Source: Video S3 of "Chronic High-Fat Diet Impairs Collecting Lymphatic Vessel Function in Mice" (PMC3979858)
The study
The authors feed mice normal chow or a high-fat diet and use near-infrared imaging in living, anaesthetised animals to ask whether diet-induced obesity affects the form and function of lymphatic vessels.

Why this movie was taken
It shows the lower limb of a K14-VEGF-C transgenic mouse, a strain with an expanded network of lymphatic vessels in the dermis, after 17 weeks on normal chow (the control diet, started at 4 weeks of age). The fluorescent lymphatic tracer P20D680 (5 µL of 25 µM) was injected into the skin of the top of the foot, and imaging began 30 s later. Single panel, greyscale, stereomicroscope with Cy5 filter set; brighter means more tracer signal. One frame per second, 140 frames; the printed clock runs from 0 to about 2 min 19 s, counted from the start of imaging. The file plays at 10x normal speed. Scale bar 2000 µm.

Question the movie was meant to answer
Where is the tracer in the lower limb after injection into the foot, and does its distribution change over time?

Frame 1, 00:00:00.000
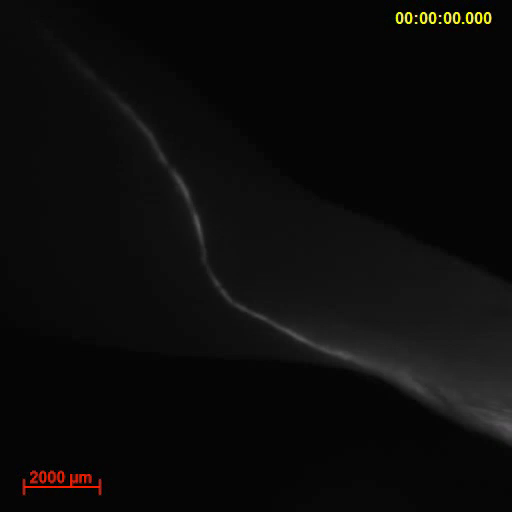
The lymphatic system of the hindlimb drains fluid and macromolecules from the skin. In general, blind-ended initial lymphatics take these up through flap-like endothelial junctions and pass them to collecting vessels, where valves set direction and smooth muscle pumps each segment (lymphangion) toward the draining node. In this strain, keratinocytes secrete VEGF-C, which acts through VEGFR-3 on lymphatic endothelium to expand the dermal network. P20D680, probably too large to enter blood capillaries readily, reports where lymph is carried. The experiment asks whether it stays in the collectors or also spreads into or leaks from the surrounding skin, here in a chow-fed control.

Transport is already under way. About 30 s after injection, one slender collector carries tracer from the foot side up the leg for more than 10 mm, far too far for diffusion, so lymph is flowing, perhaps helped by injection pressure. Its sharp edges against dim skin show no obvious leakage along the leg. Uneven brightness along it could reflect lymphangions filled to different degrees, or changes in depth; its proximal fading likewise may mean less tracer or a deeper course. Nearer the foot, several blurred strands and a diffuse glow suggest dermal lymphatics or interstitial tracer near the depot, although scattered light from the depot may contribute. A single frame cannot show pumping.

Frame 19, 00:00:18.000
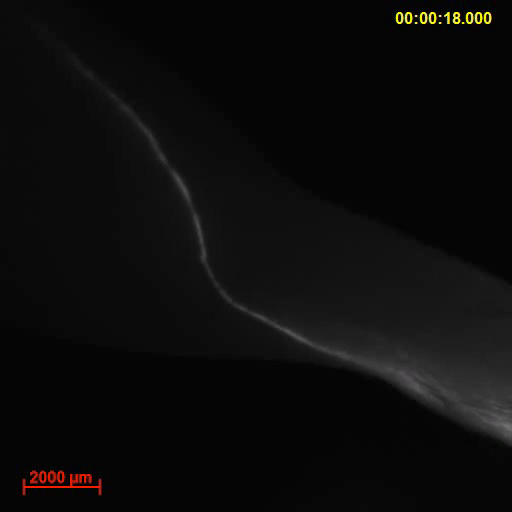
The collector keeps carrying tracer up the leg along one unbranched path, without a growing halo, and it now shows a contraction. From about 12 s the course nearer the foot loses roughly 40% of its signal; the stretch just on the foot side of the sharp bend follows and is weakest near 14 s. Meanwhile the stretch above the bend brightens, and a pulse reaches the uppermost course at 13 s. The emptied part is largely filled again by 18 s.

Emptying on the foot side paired with filling on the node side is what lymphangions ejecting lymph through valves should do, whereas a fall in supply would not brighten the vessel ahead. The change crosses about 9 mm in 2 to 3 s. With one image per second that is only a rough speed.

Nearer the foot, the strands look somewhat more distinct than at the start, perhaps because superficial dermal lymphatics are taking up tracer. Their clarity varies between moments, partly through compression, so I would not yet call this spread.

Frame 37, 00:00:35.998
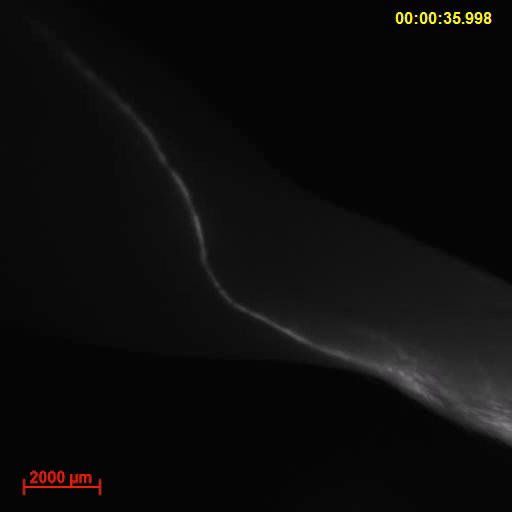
The dermal lymphatics near the foot are now filling, so tracer is spreading through skin as well as leaving by the collector. From about 27 s the strands there become brighter and more sharply resolved into a mesh, and faint new streaks reach out into neighbouring skin. Because this persists to 36 s, it strengthens the earlier tentative reading of uptake. Thread-like filling fits tracer entering a connected network better than interstitial diffusion, which should give a smooth halo. The VEGF-C-expanded plexus probably offers many such routes, with injection pressure perhaps pushing lymph into them, though some interstitial tracer may contribute to the glow.

The collector contracts twice more, still without halo or side branches. At 22 to 24 s the stretch beside the sharp bend drops to about half its signal, and the course nearer the gap and beyond it follows. At 28 to 30 s dimming starts above the bend and reaches the bend a second later, toward the foot, while the course beyond is bright until about 30 s. Contraction waves can run either way along isolated rat collectors (PMC12148206); valves would still direct the lymph nodeward.

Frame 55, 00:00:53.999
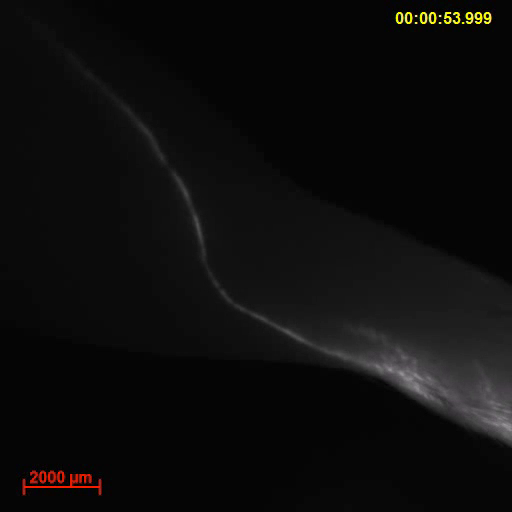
Tracer is still filling the dermal lymphatic network near the foot, so the spread seen from about 27 s is sustained. The mesh brightens gradually between 36 and 54 s. The faint streaks at its edge, one running up the leg beside the collector and one nearer the foot, become distinct branched threads. They mostly brighten along paths already faintly visible, which fits lymph loading connected capillaries better than a front diffusing through matrix. Injection pressure and weak valving in the expanded plexus probably let lymph move sideways as well as into the collector, though flow direction within the mesh cannot be read.

The collector, still without a halo, contracts once and then rests. At 38 to 41 s the stretch beside the bend loses about 60% of its signal, with dimming on both sides of it, and the uppermost course brightens near 40 s, as expected if lymph is ejected nodeward. It refills by about 46 s, and no strong dip follows before 54 s. The upper course is slightly dimmer on average. A narrow gap above the bend becomes clearer but fills briefly at 42 s, so it may be a valve or a constriction rather than overlying tissue.

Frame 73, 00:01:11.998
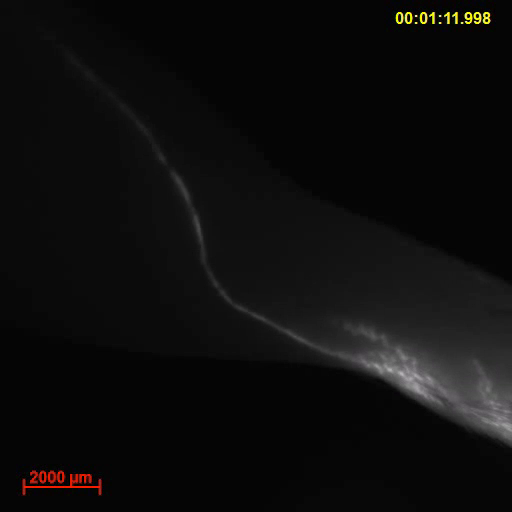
The chow-fed limb keeps both routes working: the dermal plexus near the foot goes on loading while the collector pumps tracer up the leg. The mesh brightens steadily, and the two outlying threads, one running up the leg and one nearer the foot, sharpen into beaded, branched lines. They gain signal more than length, so lymph is probably still filling connected capillaries already reached, with no broad diffusing front.

After its pause the collector contracts twice. From 60 s the course nearer the foot and then the stretch beside the bend empty, reaching their lowest signal at 61 to 63 s and recovering by 66 s; the stretch above the bend barely changes. A second contraction passes along the whole course: the part nearer the foot is dim at 67 to 68 s, the stretch above the bend at 69 s, and the course beyond the gap, which first brightens at 68 s, at 70 to 71 s. That ordered emptying crosses about 8 mm in roughly 3 s and is good evidence for a nodeward contraction. The gap is dark at 66 s while the stretch below it is full and fills as that stretch empties, which favours a valve. No halo suggests wall leakage.

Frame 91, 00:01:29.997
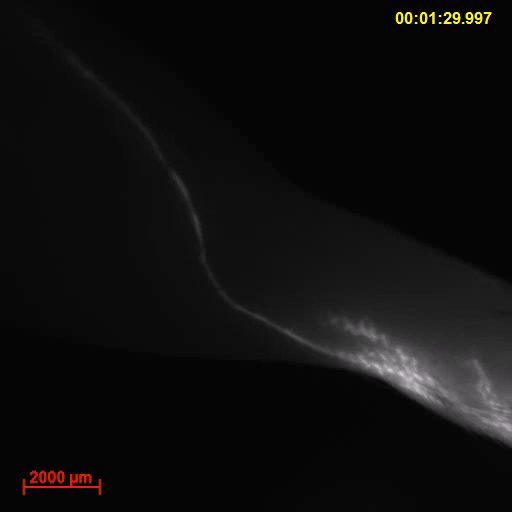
Tracer keeps loading the dermal lymphatics near the foot, and it now advances slightly along them as well as brightening them. The mesh beside the start of the collector gains signal, the thread running up the leg extends by roughly 0.1 to 0.4 mm, and the thread nearer the foot shows a clearer bent tip. Because the gain stays in branched, beaded lines, lymph is probably pushing into further connected capillaries of the VEGF-C-expanded plexus, with interstitial tracer at most adding to the glow.

The collector contracts twice. At 78 s the whole course from the foot side to the gap dims almost together, while the course beyond the gap brightens sharply and the uppermost part stays bright until about 82 s; the stretch beside the bend is slow to refill. At 88 to 89 s the foot side dims first, then the stretch above the bend, then the course beyond, which had brightened at 88 s. Both fit ejection nodeward by lymphangions, the first with neighbouring segments closely synchronised. The gap fills at 79 and 88 s, as the stretch below empties, and is dark at 82 to 86 s, as a valve opening and closing would be. No leakage halo appears.

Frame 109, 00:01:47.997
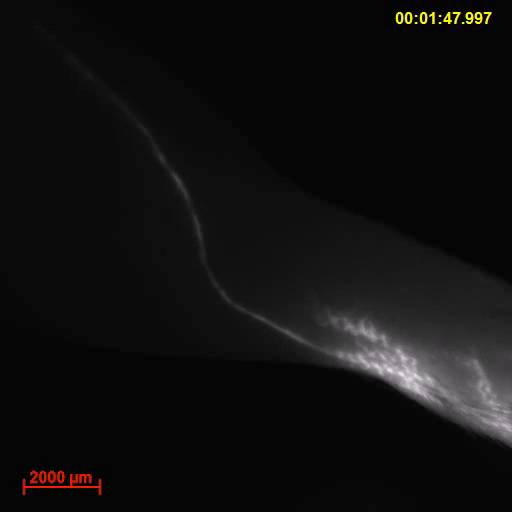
Lymph keeps moving into further dermal capillaries, so tracer is still spreading through the skin in branched paths. The mesh near the foot brightens, and from about 99 s faint wisps appear beyond the tip of the thread running up the leg, reaching roughly half a millimetre farther by 108 s. The thread nearer the foot gains a clearer side branch. A macromolecule diffusing through matrix would typically cover only tens of micrometres in 18 s, so flow through connected lymphatics is the likelier carrier, although some of this advance may be already loaded vessels rising above detection.

The collector still conducts lymph along one unbranched path without a halo, but its contractions now start partway up. At 99 to 101 s and again at 105 to 106 s the stretch above the bend dims first and the bend follows about a second later, while the course nearer the foot does not dim. Each time the course beyond the gap brightens; after the second, tracer spans the gap at 106 to 108 s and the course beyond then fades. The contraction thus seems to spread toward the foot while lymph still leaves nodeward, as an opening valve would allow.

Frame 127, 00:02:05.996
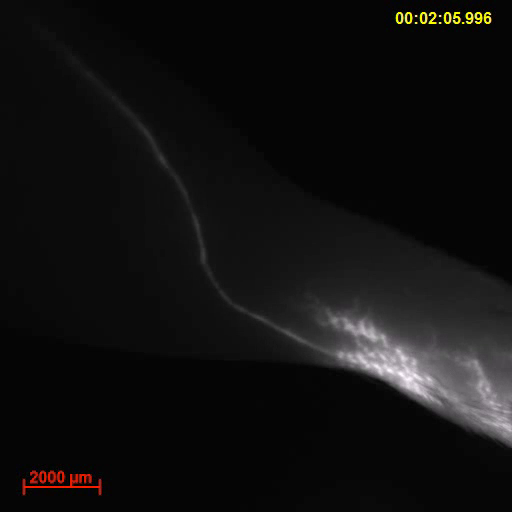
The collector is now emptying and refilling in a near-regular rhythm, strong evidence for lymphangion pumping. The stretch above the bend is filled near 111, 117 and 124 s and lowest near 114, 120 and 126 s, about one contraction every 6 s, while dermal signal shows no matching swings. Each time the course nearer the foot dims first, at about 112, 118 and 124 s, so these contractions run nodeward. The narrow gap is clear at 111 and 121 to 123 s. At 125 to 126 s the stretch below empties, tracer spans the gap and the course beyond is brighter, as expected if lymph is ejected nodeward through an opening valve; the emptying at 120 s produces little brightening beyond. No halo forms.

In the skin, lymph continues into fine dermal capillaries. The wisps beyond the thread running up the leg sharpen and reach about 0.5 mm farther, a short spur appears on its side, and a faint streak, doubtful at first, is clear between the two outlying threads by about 123 s. Some may simply be crossing the detection threshold, but branched spread still favours vessels over diffusion.

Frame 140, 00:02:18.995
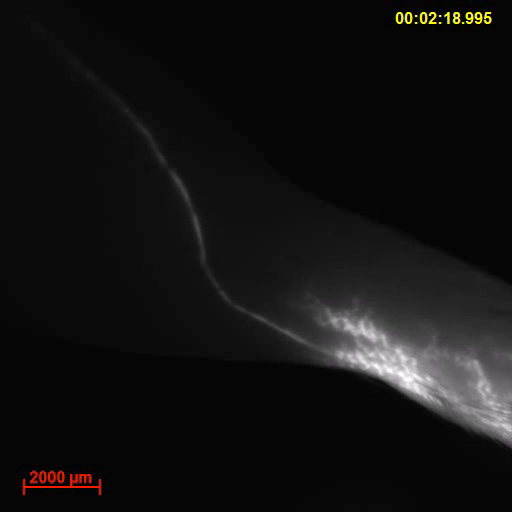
Lymph goes on loading fine dermal capillaries to the end of the recording. The faint streak between the two outlying threads resolves into a thin, curved branch, and the wisps and side spur on the thread running up the leg sharpen; the wisps reach perhaps 0.1 to 0.4 mm farther. Tracer probably is still entering connected VEGF-C-expanded vessels, though some may simply be rising above detection.

The collector stays a single path without a halo and then pauses. The contraction that emptied the stretch above the bend at 126 s passes into the course beyond the gap, which falls to about half its signal at 127 to 128 s as the stretch below refills. After that no strong dip occurs to 139 s. The stretch above the bend stays full, with a clear gap at its nodeward end near 135 s, which fits lymph held behind a closed valve between contractions. The 6 s rhythm was therefore a bout, not a steady rate.

Over the whole movie, this chow-fed limb drains through an apparently intact, contracting collector while tracer also spreads through the dermal plexus; one animal cannot reveal a diet effect.

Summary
Skin lymph enters dermal lymphatic capillaries and drains through collectors, which in general are valved and pumped by smooth muscle. In this VEGF-C-expanded limb, P20D680 takes both a collecting and a dermal route. At clock 0, about 30 s after injection, one collector already carries tracer more than 10 mm up the leg. It stays a single path with no visible halo to 139 s, although its upper course fades.

The collector pumps. About 13 strong emptyings pass over neighbouring stretches, near 12, 22, 28, 38, 60, 67, 78, 88, 99, 105, 112, 118 and 125 s, and several brighten the course ahead as the stretch behind dims. Several run from the foot toward the node, over about 8 to 9 mm in 2 to 4 s; others are nearly simultaneous or start above the bend and spread toward the foot. They come in bouts, every 6 s at 112 to 126 s, with pauses near 46–59 s and after 128 s.

From about 27 s, dermal vessels near the foot fill as a mesh. Two outlying threads sharpen by 54–72 s, the one running up the leg lengthens through to the end, and a third branch is clear by 123 s. Lymph moving through connected capillaries fits this better than diffusion. A diffuse glow around the mesh also grows, so some tracer may be interstitial, or light may be scattering.

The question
Tracer lies in one collector running up the leg and, increasingly, in a branched dermal network near the foot. Its distribution clearly changes: at 0 s the collector dominates, at 36 s a mesh is emerging, by 72 s outlying threads are distinct, and at 108 and 139 s the mesh is the brightest structure and reaches farther up the leg. The collector's route does not change, but its filling does.

The movie answers this question clearly for visible location and change. It only partly shows which compartment holds the dermal tracer, because no lymphatic marker is present and the glow is unresolved. The injection site and node are not visible. In the companion movie of a K14-VEGF-C mouse on high-fat diet, two collectors fill and no such mesh appears, but one animal of each kind cannot show a diet effect.

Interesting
1. The collector's signal falls while the dermal mesh brightens: about 10% near the foot, 20% above the bend and more beyond the gap, even when contractions pause. Lymph may be diverted into the plexus, or less concentrated tracer may be entering the collector. The trend is fairly sure, its cause uncertain. Calibrated intensity traces, with wild-type littermates and varied injection volume or pressure, would test this.

2. The dermal front running up the leg advances nearly 2 mm between 36 and 139 s, about 20 µm/s. Farther parts of the thread also reach half of their final signal later than nearer parts, so rising detection alone is unlikely to explain it, though it could exaggerate the speed. The mesh also lies beside the collector, so reflux from it is possible. Faster, higher-magnification imaging with LYVE-1 staining, plus tracer injected directly into the collector, would separate these routes.

3. A narrow gap above the bend stays in one place, is often dark while the stretch below is full and fills as that stretch empties. A valve is likely, a local constriction possible; in mouse flank collectors, valves open as the upstream lymphangion contracts (PMC4785392). The average of 5 to 6 strong contractions per minute is below the 12 to 14 reported for popliteal collectors in that study, though weak ones may be missed at one image per second. Diameter traces at high frame rate, then PROX1 or integrin-α9 staining of the same site, would decide.

